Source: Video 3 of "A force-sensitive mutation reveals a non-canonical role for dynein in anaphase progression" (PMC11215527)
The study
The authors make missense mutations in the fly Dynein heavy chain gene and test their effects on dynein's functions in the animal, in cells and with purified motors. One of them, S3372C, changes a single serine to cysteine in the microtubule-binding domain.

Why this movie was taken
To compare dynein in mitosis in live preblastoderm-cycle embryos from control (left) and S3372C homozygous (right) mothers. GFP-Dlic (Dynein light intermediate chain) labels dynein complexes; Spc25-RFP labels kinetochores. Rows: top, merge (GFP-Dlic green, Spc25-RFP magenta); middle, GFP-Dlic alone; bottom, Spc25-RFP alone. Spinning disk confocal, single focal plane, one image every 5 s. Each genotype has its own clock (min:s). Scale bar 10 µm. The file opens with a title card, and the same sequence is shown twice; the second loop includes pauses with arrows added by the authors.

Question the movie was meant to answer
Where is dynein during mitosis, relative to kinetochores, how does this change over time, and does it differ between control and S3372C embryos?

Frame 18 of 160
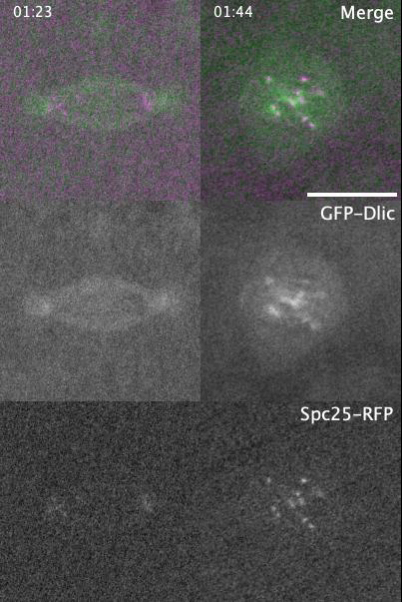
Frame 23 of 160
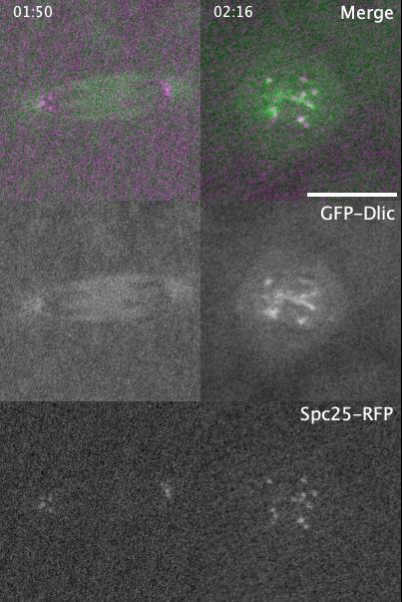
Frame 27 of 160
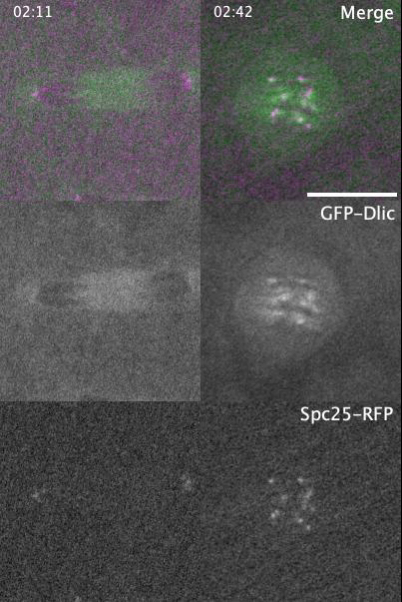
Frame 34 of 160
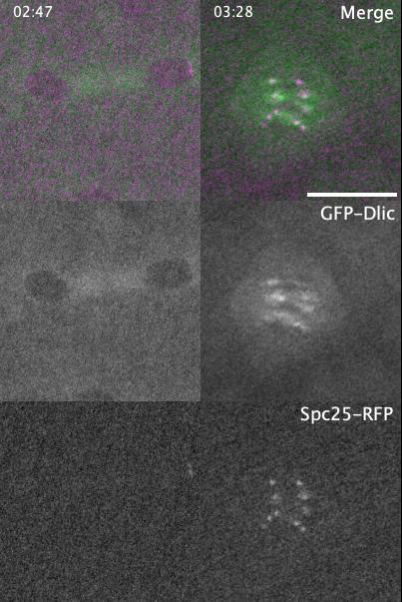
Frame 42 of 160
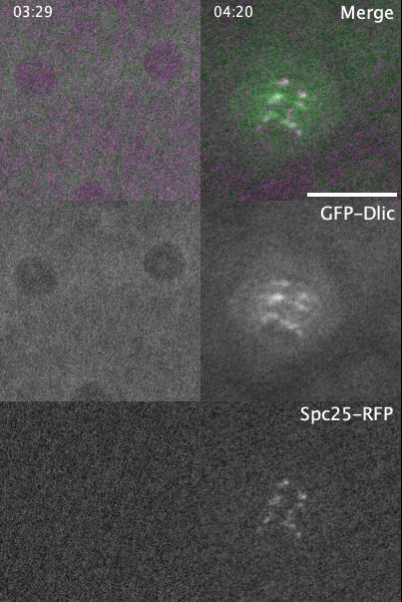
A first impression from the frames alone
Dynein streaks run across the space between the facing kinetochore rows, not only poleward of them. At about 2:42-3:41 several parallel GFP-Dlic streaks span the roughly 3 µm gap between the Spc25 rows. Dynein being stripped from attached kinetochores should lie on kinetochore microtubules on the poleward side, so a bridge between the rows is unexplained. Inference: mutant dynein may sit on bridging microtubule bundles that link sister kinetochore fibres, may mark overlapping antiparallel bundles that the control spindle does not show decorated before anaphase, or may coat stretched chromatin between sisters. The rows may also not be sister pairs.

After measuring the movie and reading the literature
Mutant dynein streaks cross between facing kinetochore rows
In the one arrested mutant fly-embryo spindle filmed, dynein forms streaks that cross the gap between two rows of kinetochores, but faint kinetochore signal in part of that gap means some of it may be blur from chromosomes at other depths.

This rests on one mutant spindle in a single focal plane, and the tests that would decide it (a Z-stack, dynein with tubulin and DNA, proof of sister pairing) cannot be run here. The one available check, for kinetochore signal inside the gap, came out partly against a true bridge.

Dynein normally carries checkpoint proteins off attached kinetochores toward the poles, so a signal between facing kinetochores is not the simplest expectation. It is there. With the broad spindle glow removed, two dynein ridges cross the middle of the gap above every background strip in 10 of 10 frames of the window, and a third in 7 of 10. Streak contrast there exceeds that at the same distance poleward of the rows in 10 of 10 frames, and in 55 of 59 frames of the loop. In the one control spindle the gap is darker than its sides in 12 of 12 frames tested. Channel offset and saturation do not explain it.

The description needs correction. The bridges are unequal: clear at the bottom, merged with a neighbour in the middle, weak at the top. Single-frame path tracing does not certify individual lanes: few exceed the values found for paths inside the spindle. Streaks are brightest at kinetochores, not mid-gap, and they are present throughout, not only from 2:42 to 3:41.

The cause is untested. Faint Spc25 lies in the gap along the bottom lane (9 of 9 frames) and the middle lane (9 of 10), and red follows green as elsewhere in the spindle. Kinetochores at other depths would do this; so would bleed-through. The best account is a mixture: mutant dynein built up on microtubules at and beside kinetochores, plus blur. Mutant Rod also forms axial bars, and mutant microtubule bundles seem to cross the equator, without the markers for a repeat. Bundles beside kinetochores are known in S2 cells and bridging fibres in human cells; a microtubule track here is inferred. Against it, Fig. 7A shows mutant bundles ending at kinetochores.

If the rows are sisters, their 3.2 µm separation exceeds the roughly 2 µm maximum in Fig. 7B. Hyper-stretched sisters are known in prolonged arrest. Sister identity is not shown.

The paper shows the streaks in Fig. 6A, probably from this same spindle, and reports extension along neighbouring microtubules. What it leaves unsaid is only that they reach between the rows. Feo alone might not settle it, as it does not mark metaphase bundles in S2 cells.

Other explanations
1. Projection only: out-of-focus kinetochores and poleward fibres fill the gap. About 30%. For: red excess in the gap in bottom 9 of 9 and middle 9 of 10 single frames; dim foci in mid-gap in averages of frames 22-24 and 55-57. Against: top lane shows none (5 of 10, average no excess), but that bridge is weak; green bleed-through into red would look the same, so the test is not decisive.
2. Dynein selectively on bridging fibres linking sister kinetochore fibres. About 10%. For: lanes curve between facing foci; such fibres exist in human cells. Against: streaks peak at kinetochores, not mid-gap; no overlap marker; sister identity unproved.
3. Dynein on stretched chromatin between over-separated sisters. About 7%. For: 3.2 µm row separation exceeds the roughly 2 µm maximum of 20 mutant pairs in Fig. 7B; chromatin strands roughly along the axis in Video 1. Against: no DNA label; in the Fig. 6A S3372C/+ spindle the brightest Dlic streak lies beside the histone mass.
4. Channel offset, saturation or display artefact. About 3%. Against: offset 0-1 px, no saturation.

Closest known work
Nearest: PMC11215527 (opened, the source): same mutant and marker, build-up near kinetochores and along microtubules. What is left as new is only the position, across the inter-row gap, in one spindle. PMC10418259 (opened, preprint): same data and wording. PMC6003134 (opened): S2 metaphase cells have interpolar bundles and fibres beside kinetochores; Feo does not mark metaphase bundles, so the proposed Feo test could be negative; dynein on these bundles not seen in passages read. PMC4728446 (opened): PRC1 bridging fibres between sister k-fibres in human cells; no dynein on them in passages read. PMC3149067 (opened): Spindly F258A and other metaphase arrests give hyper-stretched sisters and loss of cohesion; human cells, no dynein streaks in passages read. PMC4956306, PMC3030593, PMC9364240, PMC10711656, PMC6224608: search openings only.

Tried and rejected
Straight lines between automatically paired foci: pairing favours about 27 px and lanes curve; distance taken from two-group clustering instead. Peak counts: 1.6 false peaks per background strip, dropped. Raw prominence: inflated by the spindle-wide hump, replaced by hump-removed profiles. Per-frame path tracing: first null was contaminated by label and edges; the second still gives high values inside the spindle, so single lanes are not certified. First kymograph script failed. Registration artefact: offset 0-1 px. Video 4 as a repeat: no kinetochore marker, and its bar is 20 µm in the legend but 10 µm in Fig. 7C. Video 1 rotation missed the spindle axis; used by eye only.

